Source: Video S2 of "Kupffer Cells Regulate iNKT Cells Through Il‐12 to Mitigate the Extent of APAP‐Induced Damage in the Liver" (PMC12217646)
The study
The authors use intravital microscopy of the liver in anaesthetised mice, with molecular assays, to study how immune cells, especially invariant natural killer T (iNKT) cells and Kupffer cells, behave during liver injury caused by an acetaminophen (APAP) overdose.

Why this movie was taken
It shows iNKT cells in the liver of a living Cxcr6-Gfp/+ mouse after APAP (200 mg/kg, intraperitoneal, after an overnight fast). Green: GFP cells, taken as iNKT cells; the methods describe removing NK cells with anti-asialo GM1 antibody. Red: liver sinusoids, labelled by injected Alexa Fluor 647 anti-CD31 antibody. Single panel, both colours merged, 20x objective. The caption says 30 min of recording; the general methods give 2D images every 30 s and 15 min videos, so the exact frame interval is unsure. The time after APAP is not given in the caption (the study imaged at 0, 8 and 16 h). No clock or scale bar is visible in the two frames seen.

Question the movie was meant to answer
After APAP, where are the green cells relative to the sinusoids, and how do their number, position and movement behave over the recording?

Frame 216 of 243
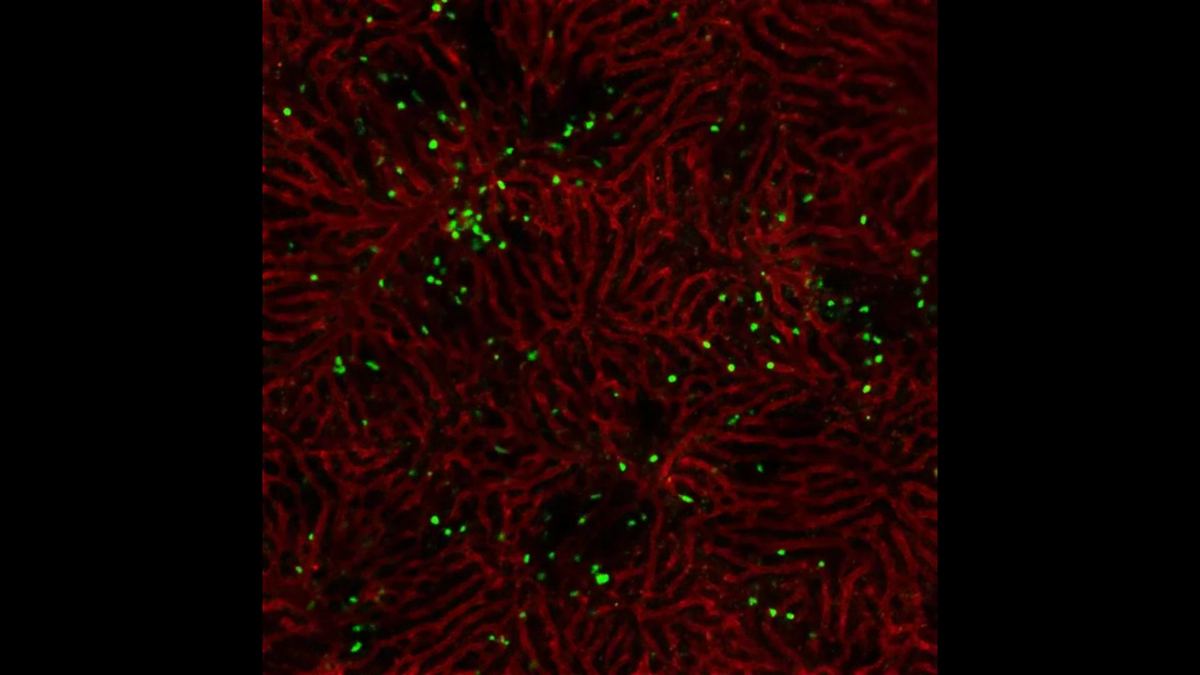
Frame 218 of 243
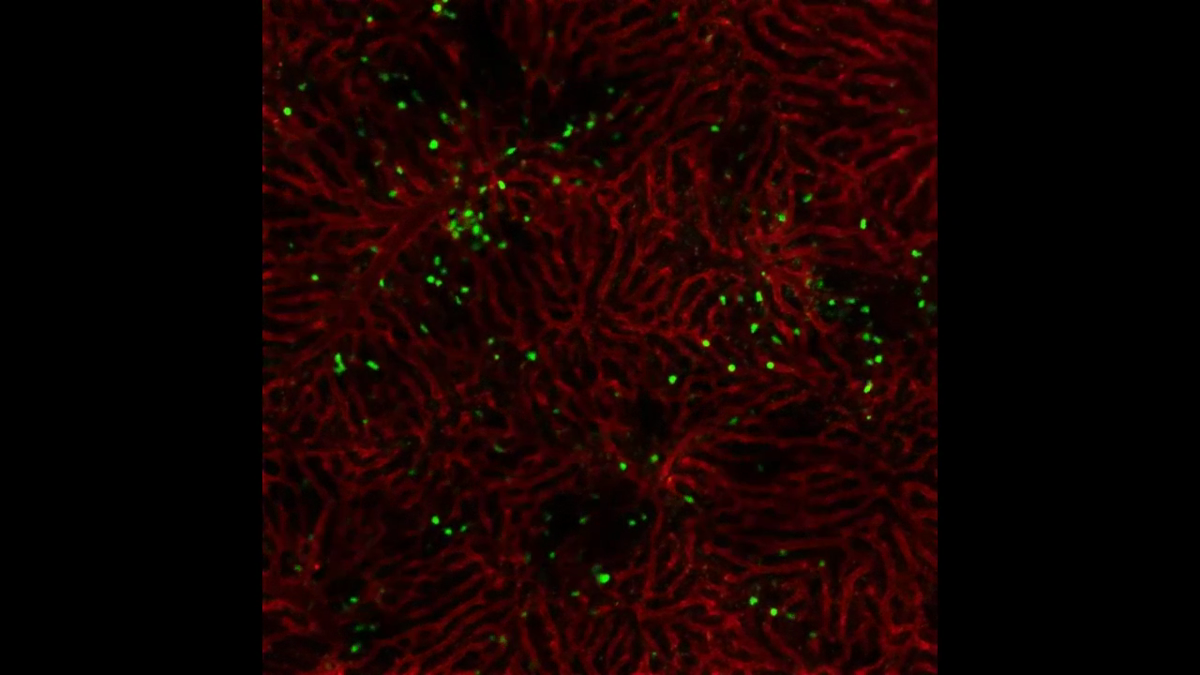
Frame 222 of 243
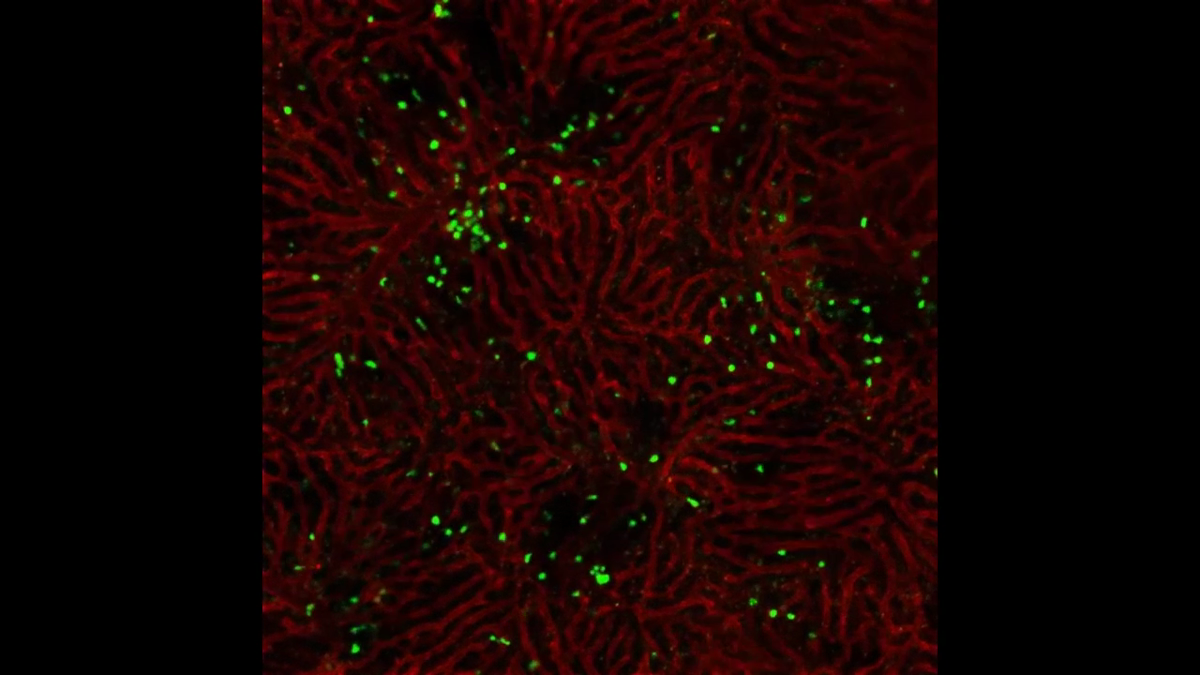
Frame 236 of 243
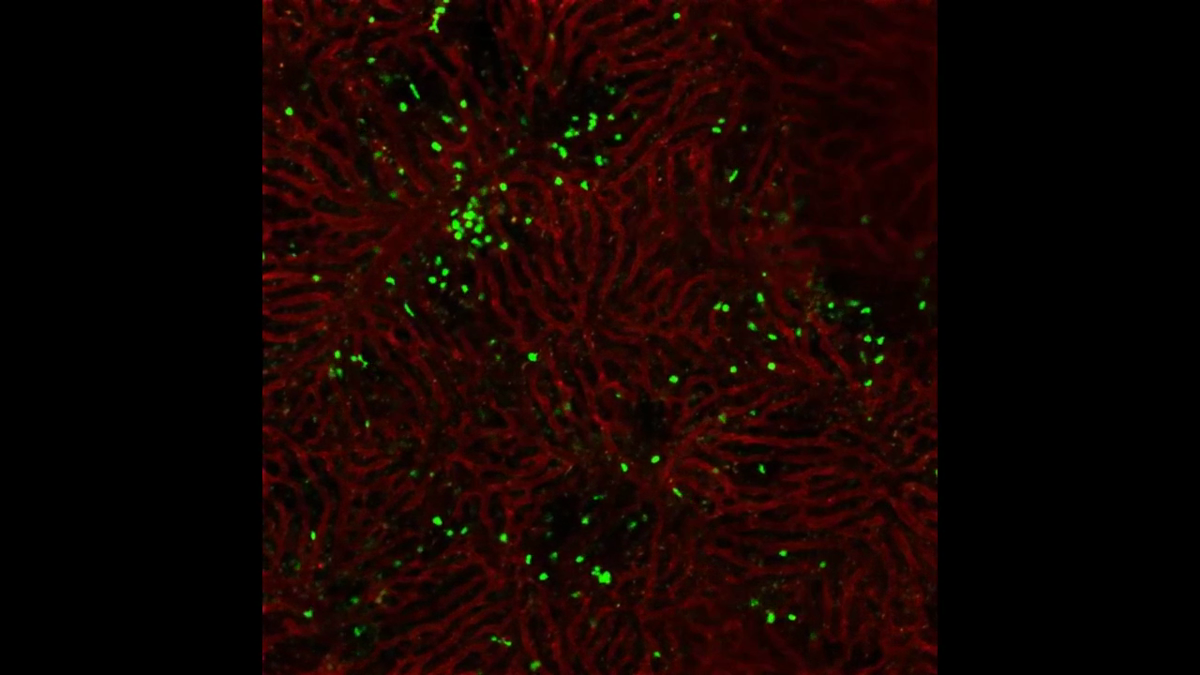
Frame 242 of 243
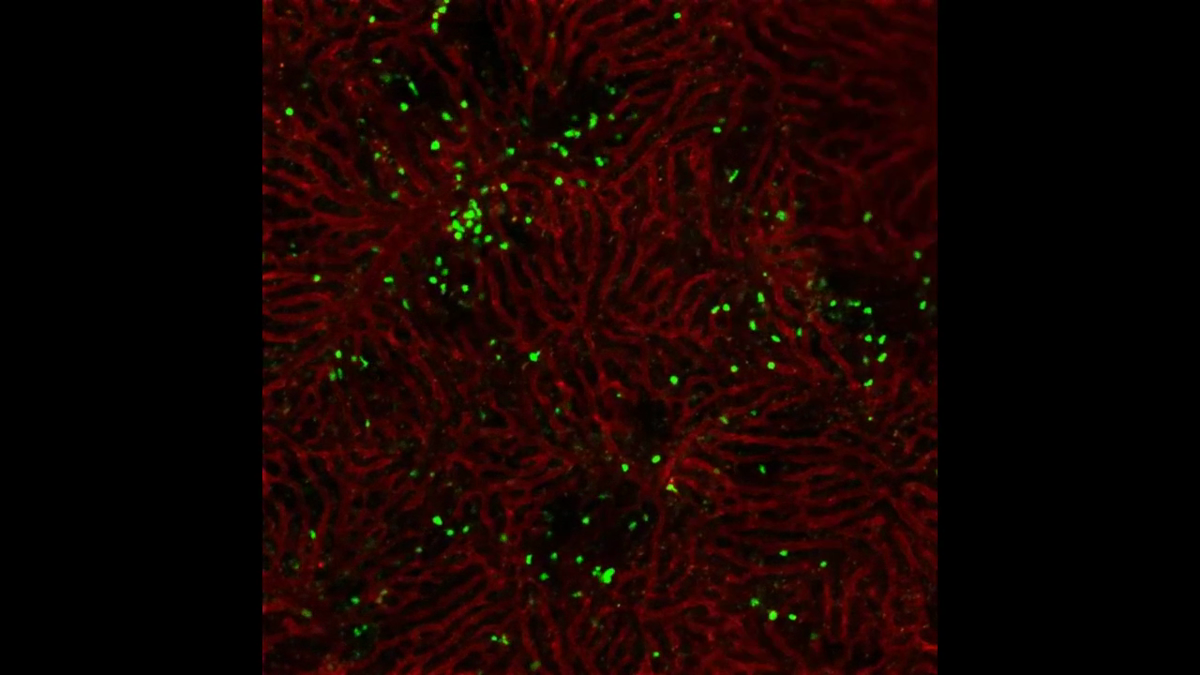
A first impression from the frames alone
A long-adherent cell lets go and ends beside another GFP cell in one imaging step. Seen: the compact cell stays put for about 24 min, slides slightly between 217 and 222, and is absent from its site at 224. In that same image a second compact cell lies against the formerly forked cell, about four cell widths away. The earlier slide points broadly toward the new site. The pair stays close through 242 with a small gap opening. Inference: this could be detachment, flow and re-arrest, or a fast directed move to a partner. The slide toward the eventual site makes pure chance less attractive. No image shows the transit, so replacement by another cell remains possible.

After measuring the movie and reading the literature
A parked liver immune cell hops to another
In one mouse liver after an acetaminophen overdose, one green immune cell that had stayed at one spot for about 25 minutes vanished between two pictures, and a green cell of like size and brightness was then touching another green cell 32 pixels (roughly 30-47 µm) away along the same small blood vessel.

Two limits come first. No image shows the transit, so identity is inferred, and this is 1 event in 1 mouse. The chance test also weakened: focus or tissue was disturbed at 216-224 and other green regions brightened in the same step, so a coincident arrival nearby has a probability nearer 0.06 than my first estimate of 0.006.

The movie shows GFP cells in an acetaminophen-injured liver that mostly stay put: of 108 bright cells in the first image, 79 sites are occupied in at least 60 of 62 images. The file holds 62 images, each stored twice, about 30 s apart if the captioned 30 min is right.

What is seen: one compact cell over a sinusoid keeps its place in 52 of 52 images. From about frame 212 it creeps 7.7 px along the vessel after drift is removed. At 224 its site is empty and stays so in all 10 remaining images. In the same image a cell of similar area and peak brightness lies against the formerly forked cell, 32 px away, and GFP there rises from 8.2k to 15.6k. Two compact neighbours neither move nor dim, and a faint spot near the forked cell is still present.

A continuous CD31-positive segment, 36 px long, joins the two places. Such a route is uncommon: 3 of 72 directions from this site match it, and 0 of 600 random on-vessel pairs (17 of 600 by a looser rule). Of 2 strictly defined vanishing cells, 1 has a new bright cell nearby; S1 and S4 give none. I put one cell at about 0.78 and replacement at about 0.2.

What is untested: cause and mechanism. The needed speed, 67-105 µm/min on an uncertain scale, exceeds the reported average crawl of about 10 µm/min, which favours release into flow, but flow direction is unknown and the S1 comparison depends on the link limit. The disturbance may have helped dislodge the cell.

Movement towards a partner is not supported. The forked cell was itself moving towards the meeting point, and the two overlap for about 2.5 min, seem to change sides and are 11 px apart at the end.

The source figures that show this experiment (2 to 5) and the passages read report restricted movement, with a few longer tracks, not this event. The nearest paper opened, PMC4438604, describes detachment only under adhesion blockade. The result is real but anecdotal.

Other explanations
1) Replacement: A left by blood or depth and another GFP cell arrived (about 0.2). For: no image of transit; disturbed plane; other GFP gains at the same step; brightness is a weak mark (25% of 121 cells within 10% of the same sum). Against: preceding slide, shared vessel, neighbours unchanged.
2) Focus artefact only, nothing moved (under 0.03): neighbours unchanged; site empty in 10 of 10 later images.
3) Division or fragmentation of the forked cell, or brightening of the dim spot (together under 0.03): pair GFP about doubles; dim spot still visible.
4) Directed seeking of a partner: not shown. The forked cell itself moved towards the meeting point (y about 290 to 306 over 206-224), the two later separate, and a cell at that vessel's end may just be an obstacle.
5) Splice or missing image: change at 223-224 is ordinary (2.17) and neighbours do not jump; a longer real interval cannot be excluded without a clock.
6) Mechanical dislodging by the tissue disturbance: compatible with the best reading; untested. A like disturbance at 206-208 did not free the cell.

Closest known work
Nearest opened: PMC4438604 (review, passages): liver GFP iNKT cells crawl at about 10 µm/min independent of flow and arrest when activated; with LFA-1/ICAM-1 blockade they detached in collecting venules. Same: adhesion can be lost. Left as new here: one unblocked, long-parked cell in a sinusoid after APAP that seems to let go and stop again at once beside another GFP cell.
PMC12217646 (source, opened): same movie; restricted movement, not this event. PMC7527534 (review, opened): patrol, arrest, clustering; repulsion, retention and infiltration after focal injury; no such hop in passages read. PMC7797696 (opened at passages): iNKT and Kupffer clusters in steatohepatitis; none found. PMC1073691 (Geissmann 2005): tried, not available, not read, so prior description there is not excluded. Other hits seen as abstracts only.

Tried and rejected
Two end-and-begin pairs at frame 204 were split or merge errors when viewed; the ending at 224 near (586, 568) is a cluster split. The first vanish detector missed the known event; with a wider stability radius it found it, so its thresholds were tuned on this event. The box search for GFP gains and losses returns 69 gains and 61 losses, most of them near clusters or at the disturbance, so it does not single out this event. S1 tracking with a 35 px link limit is ambiguous. Pixel size: the Fig. 2B bar implies about 1.5 µm/px if the same field; unconfirmed.

